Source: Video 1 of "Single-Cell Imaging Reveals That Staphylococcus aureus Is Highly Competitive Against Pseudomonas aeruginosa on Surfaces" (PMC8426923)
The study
The authors film single bacteria growing into microcolonies on agarose pads, P. aeruginosa PAO1 and three S. aureus strains (Cowan I, 6850, JE2), each alone or mixed 1:1, and use automated image analysis to compare growth with and without the other species.

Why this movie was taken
It is the monoculture comparison for the mixed-species movies, showing P. aeruginosa without S. aureus. The PAO1 strain carries a constitutive chromosomal GFP, used to tell the species apart, but the frames supplied are greyscale phase contrast, with cells dark on grey. One field of view, widefield, 60x oil phase objective, TSB + 1% agarose, 37 °C. The methods give one image every 10 min for six hours; the file has 35 frames and no printed clock. The white scale bar has no stated length.

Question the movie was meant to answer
How do single P. aeruginosa cells behave on a surface without a competitor: when does each first divide, how many cells does it produce, and does the group's centre shift in a consistent direction?

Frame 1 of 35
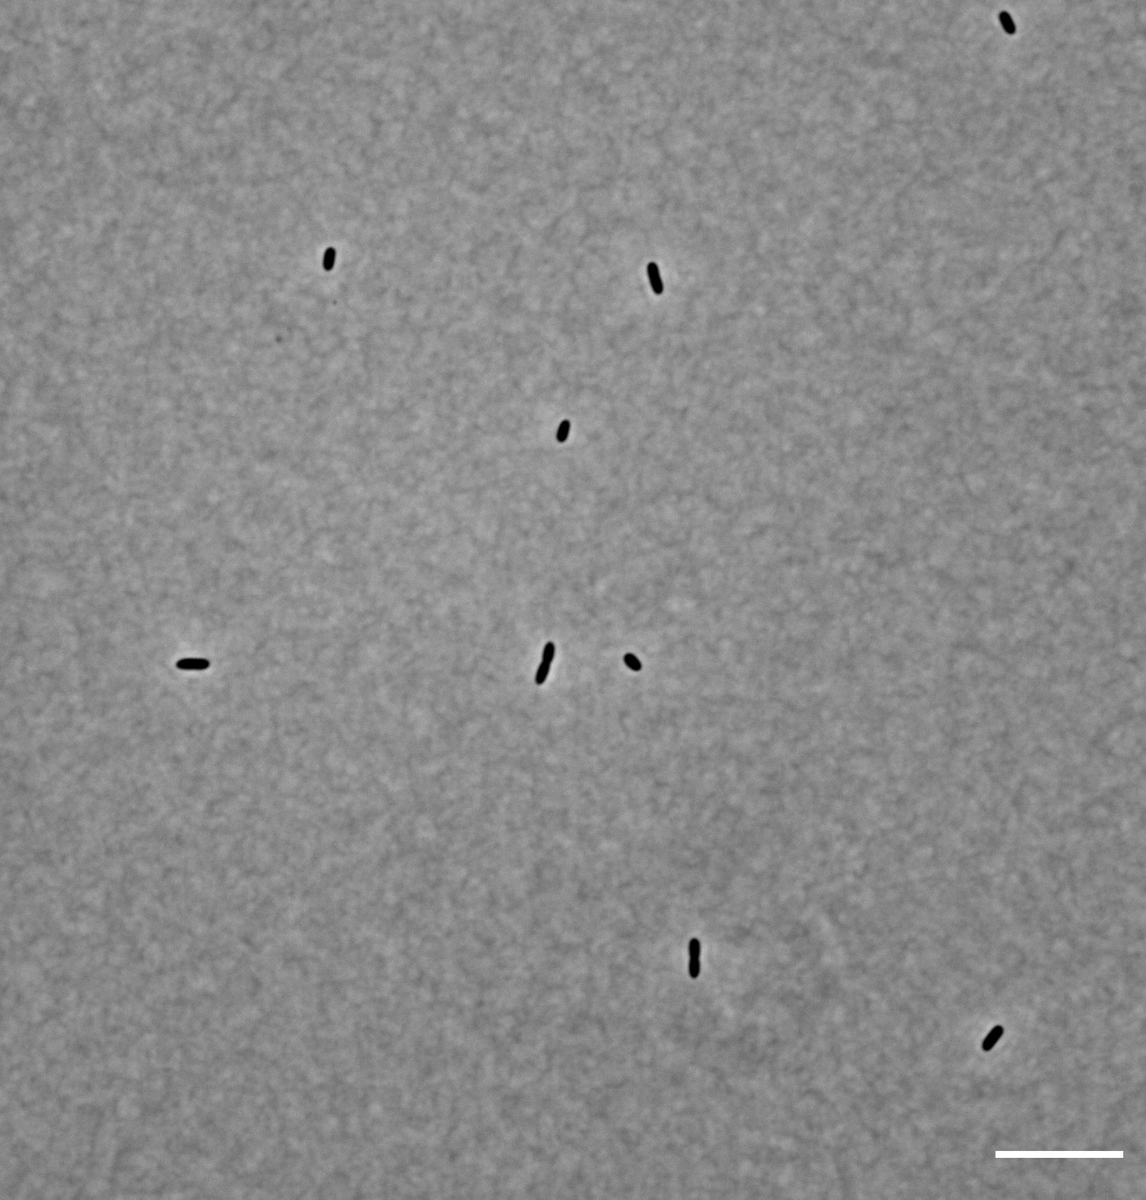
Single *P. aeruginosa* PAO1 cells, rod-shaped Gram-negative bacteria, lie between glass and a nutrient agarose pad at 37 °C, each the potential founder of a clone. In this species, as in other rods, a cell elongates by inserting new peptidoglycan along its side wall. An FtsZ ring then recruits the division machinery to mid-cell, where the envelope constricts and splits. Because the pad confines the daughters, they should stay beside their parent and build a flat microcolony, unless they move. PAO1 can crawl with type IV pili, which extend, attach and retract, whereas its flagellum is probably of little use under agarose. With no *S. aureus* present, the movie sets the baseline for first division, cell output and any directed drift of the group.

The founders are now nine well-separated bodies at different points in the cell cycle. The shortest are stubby rods, probably recently divided or still small from the inoculum culture. Others are about twice as long, and two, one near the centre of the group and one below it, already have a mid-cell waist, so septation was under way before filming began. First-division times should therefore vary partly because of starting stage. One frame cannot show whether the cells are growing yet or moving.

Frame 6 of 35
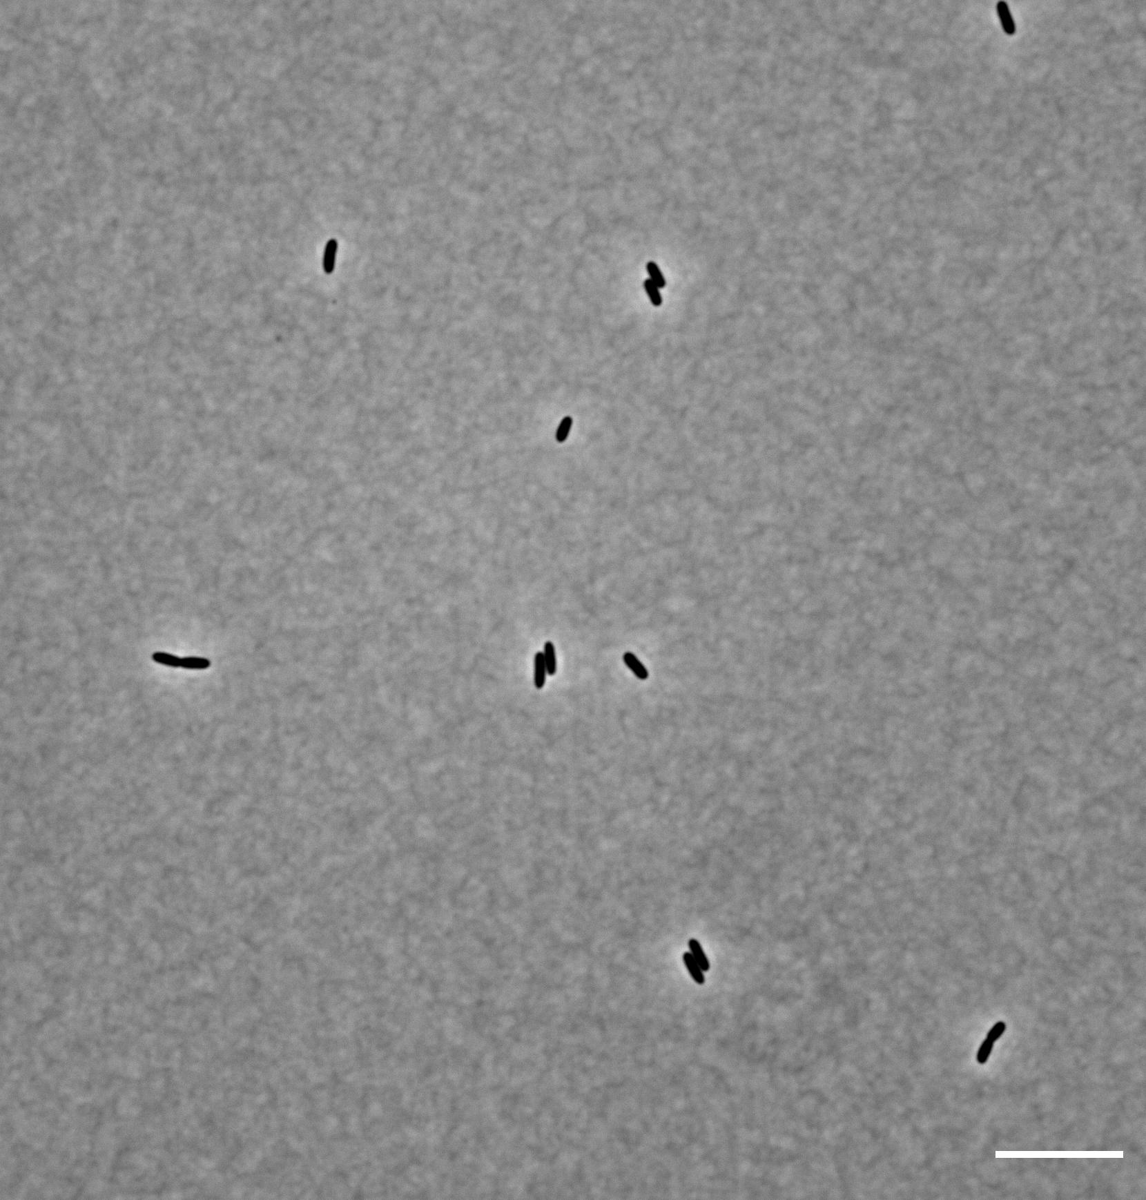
The founders are growing and starting to divide, at different times as their starting stages predicted. At 10 min per frame, this interval is about 50 min. The two cells that began with a waist split first, and the upper-middle founder has followed, giving three two-cell clones. In each, the daughters first kink at the septum, then lie side by side by the next frame or two. In other work on rods, elongation against poles stuck to the surface makes a fresh pair buckle and slide alongside; that is probably the cause here, though a pilus pull cannot be excluded.

The leftmost founder has lengthened about 1.7-fold, mostly at one end, perhaps because its other pole is better anchored. It and the lower-right founder are now constricted. Elongation quickens after the first few frames, suggesting recovery from lag, but the small founder above the central pair has barely lengthened. No clone has travelled away, so there is no sign yet of sustained crawling.

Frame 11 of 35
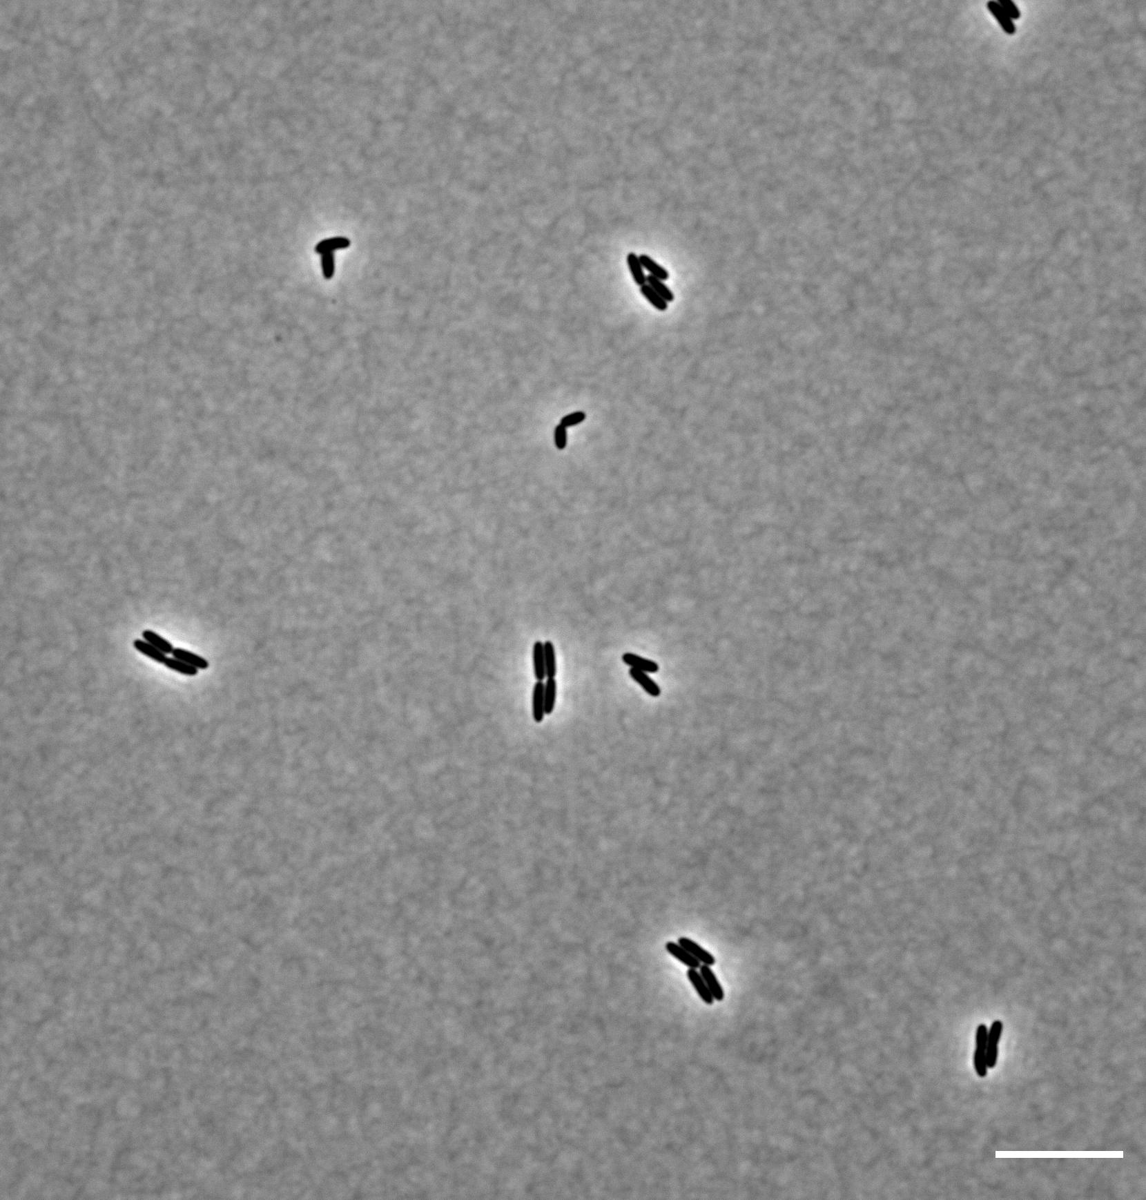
Every founder has now divided, and four clones have completed a second round, bringing the field from about 12 cells to about 26. The small, late founder began lengthening visibly, constricted and has just kinked at its septum, so it was delayed rather than inactive. The earliest founders broke at the septum about 20–40 min into the movie and this last one near 100 min, so first divisions spread over roughly 60–80 min, probably reflecting different lag as well as starting stage. The leftmost clone went from two to four cells in only 30–40 min, so growth is now fast; sisters divide almost together, as expected from shared size and cycle stage.

The same mechanics recur: new pairs bend and then slide alongside, though the upper-left daughters have pivoted into a T. In the central clone, the paired cells divided without buckling, probably because each braced its neighbour. That clone lengthened almost entirely from one end, shifting its centre without crawling. No cell has left its clone, so centre shifts so far fit uneven growth; brief pilus pulls remain possible.

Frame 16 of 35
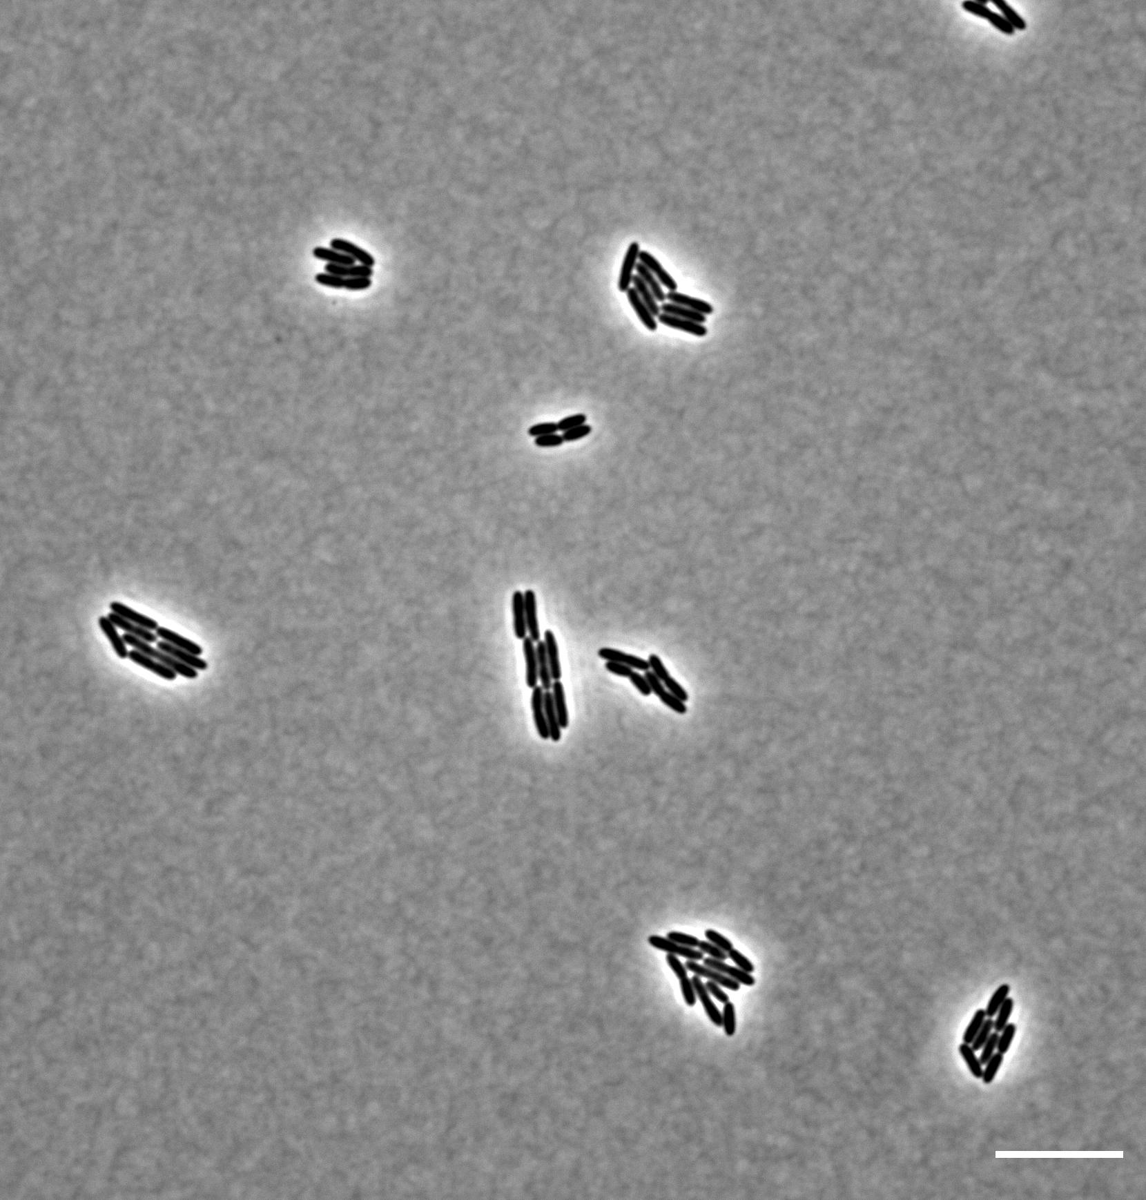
The clones are now in fast, near-exponential growth: visible cells rise from about 26 to a little over 60 in about 50 min, while the area they cover grows 2.8-fold, a doubling in about 33 min. Area outpaces number, so the cells are probably lengthening a little as well as multiplying. The late clone has gone from two cells to four, so its lag has ended, but it stays about a generation behind most of the others. Small differences in starting time are thus carried forward as differences in clone size.

Within clones, elongating cells push on their neighbours and packed groups hinge at weak junctions. The upper-left T folded into a parallel stack, and a block of sisters in the upper-middle clone swung outward. The lower-middle clone is splayed into several differently aligned blocks. In the central clone, an end cell jutted out and divided, and its daughters then slid side by side; growth pressure, adhesion or pili could each contribute.

The central clone extends mainly upward and the leftmost mainly outward to the left, while the upper-middle spreads to the lower right. With no shared direction and no cell leaving, these centre shifts favour uneven growth over directed crawling.

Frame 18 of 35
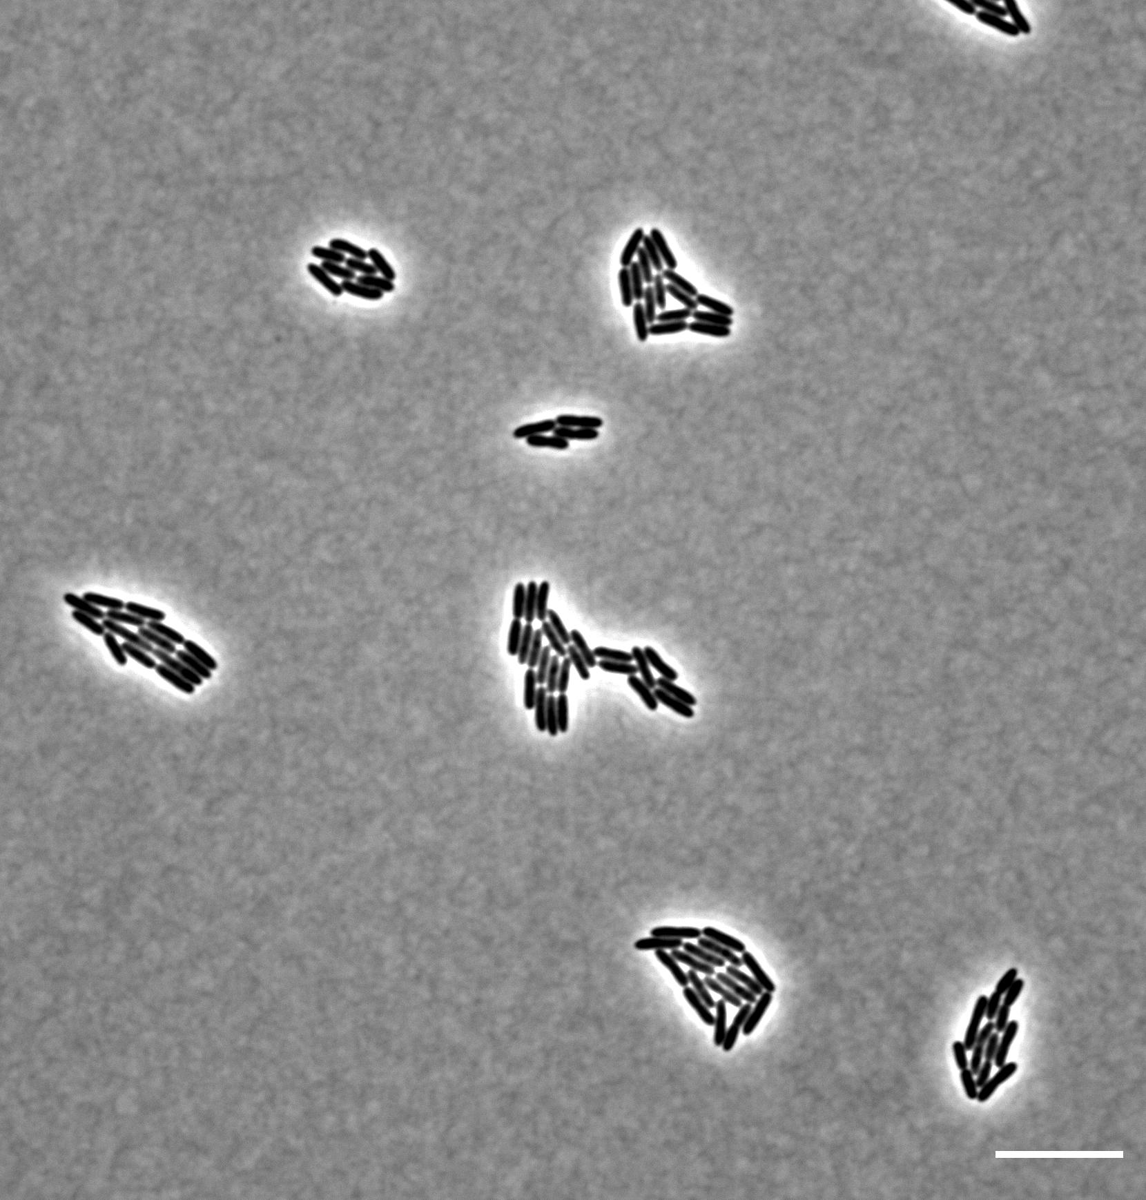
The clones are no longer all isolated: the central clone and its right-hand neighbour now touch, so growth can push one against the other. In the first 10 min an end cell of the right-hand clone projects toward its neighbour. In the next 10 min the central clone's oblique cells reach the gap as that projection folds into a parallel pair. Buckling and sliding under growth pressure could explain both moves, though a pilus pull is possible and 10 min steps blur which cell went where.

The central clone, earlier braced and lengthening upward, now buckles. It roughly doubles its cells while its length barely changes, so new growth goes sideways, probably because resistance along the column has risen. The upper-middle clone bends around a small cell-free gap.

The field holds very roughly 100 cells, and the area they cover has grown 1.6-fold in 20 min, a doubling in about 30 min and the fastest growth so far. The late clone's four cells elongate and constrict, but none has clearly separated. The leftmost clone still extends mainly up and left, with no shared drift.

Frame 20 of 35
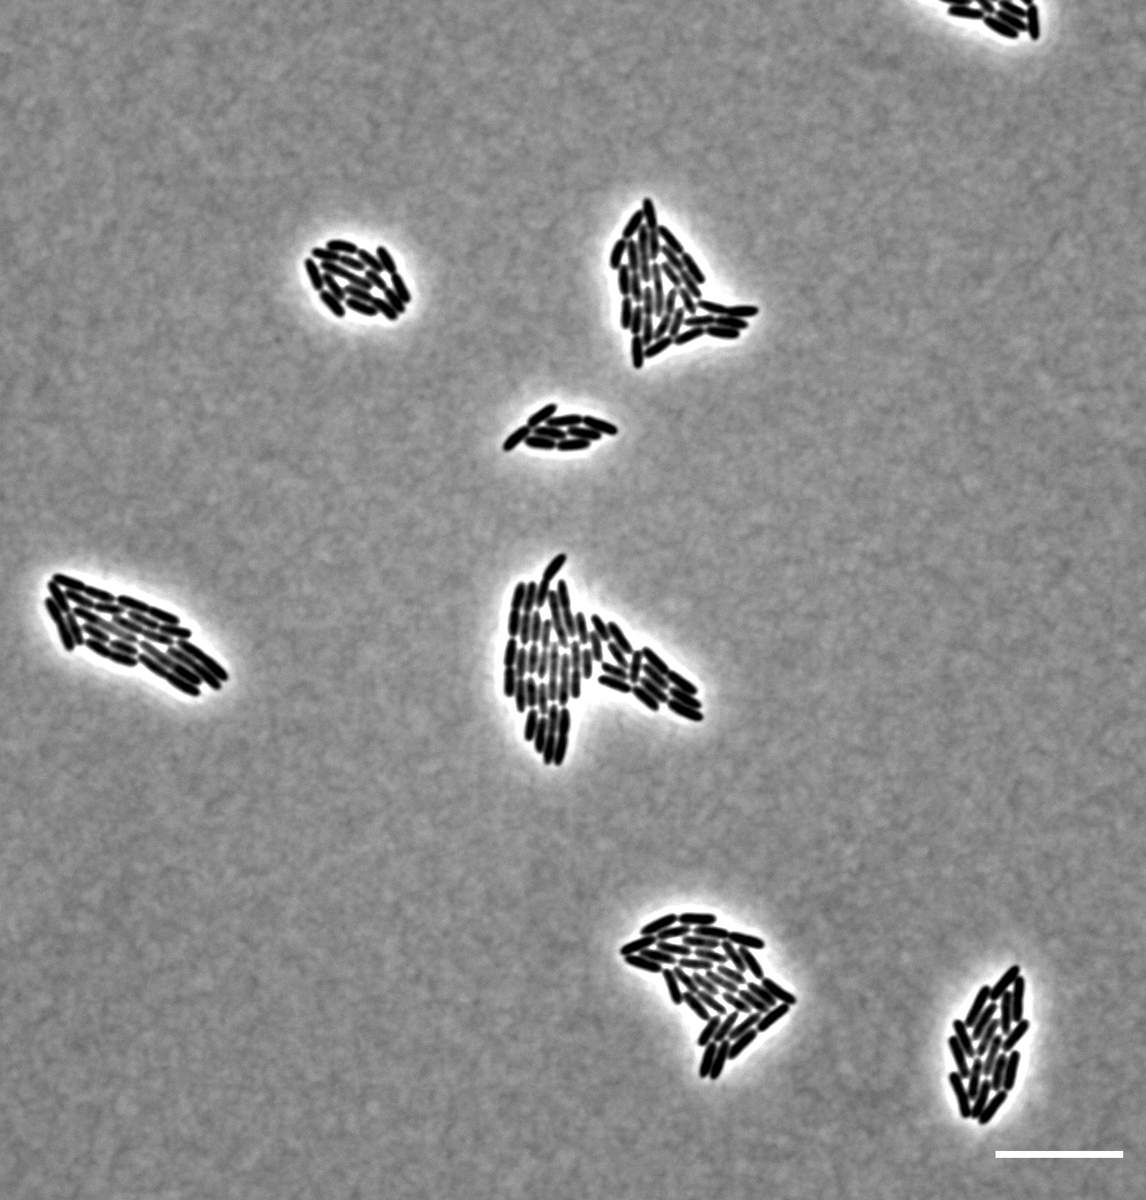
Growth is now tightening the clones as well as enlarging them. The late clone gives the clearest count: its four constricted cells become about eight in the first 10 min and then lengthen, a nearly synchronous round that shows it is growing normally, though still behind. Crowding makes counts elsewhere approximate, but every clone has gained cells.

Where the central clone meets its right-hand neighbour, a narrow contact becomes a broad front. The central clone's oblique cells turn toward its main columns while the neighbour packs into parallel files, probably because mutual pushing aligns rods. In the upper-middle clone, growing cells nearly close the internal gap. Elsewhere the alignment breaks: end cells of the upper-left and leftmost clones turn across the long axis, and one cell juts from the top of the central clone, still attached. Growth pressure could do this; pili remain possible.

The central clone now lengthens downward, weakening my suggestion that resistance along its column had stopped extension. Its reversed bias, with no cell leaving, again argues against directed crawling.

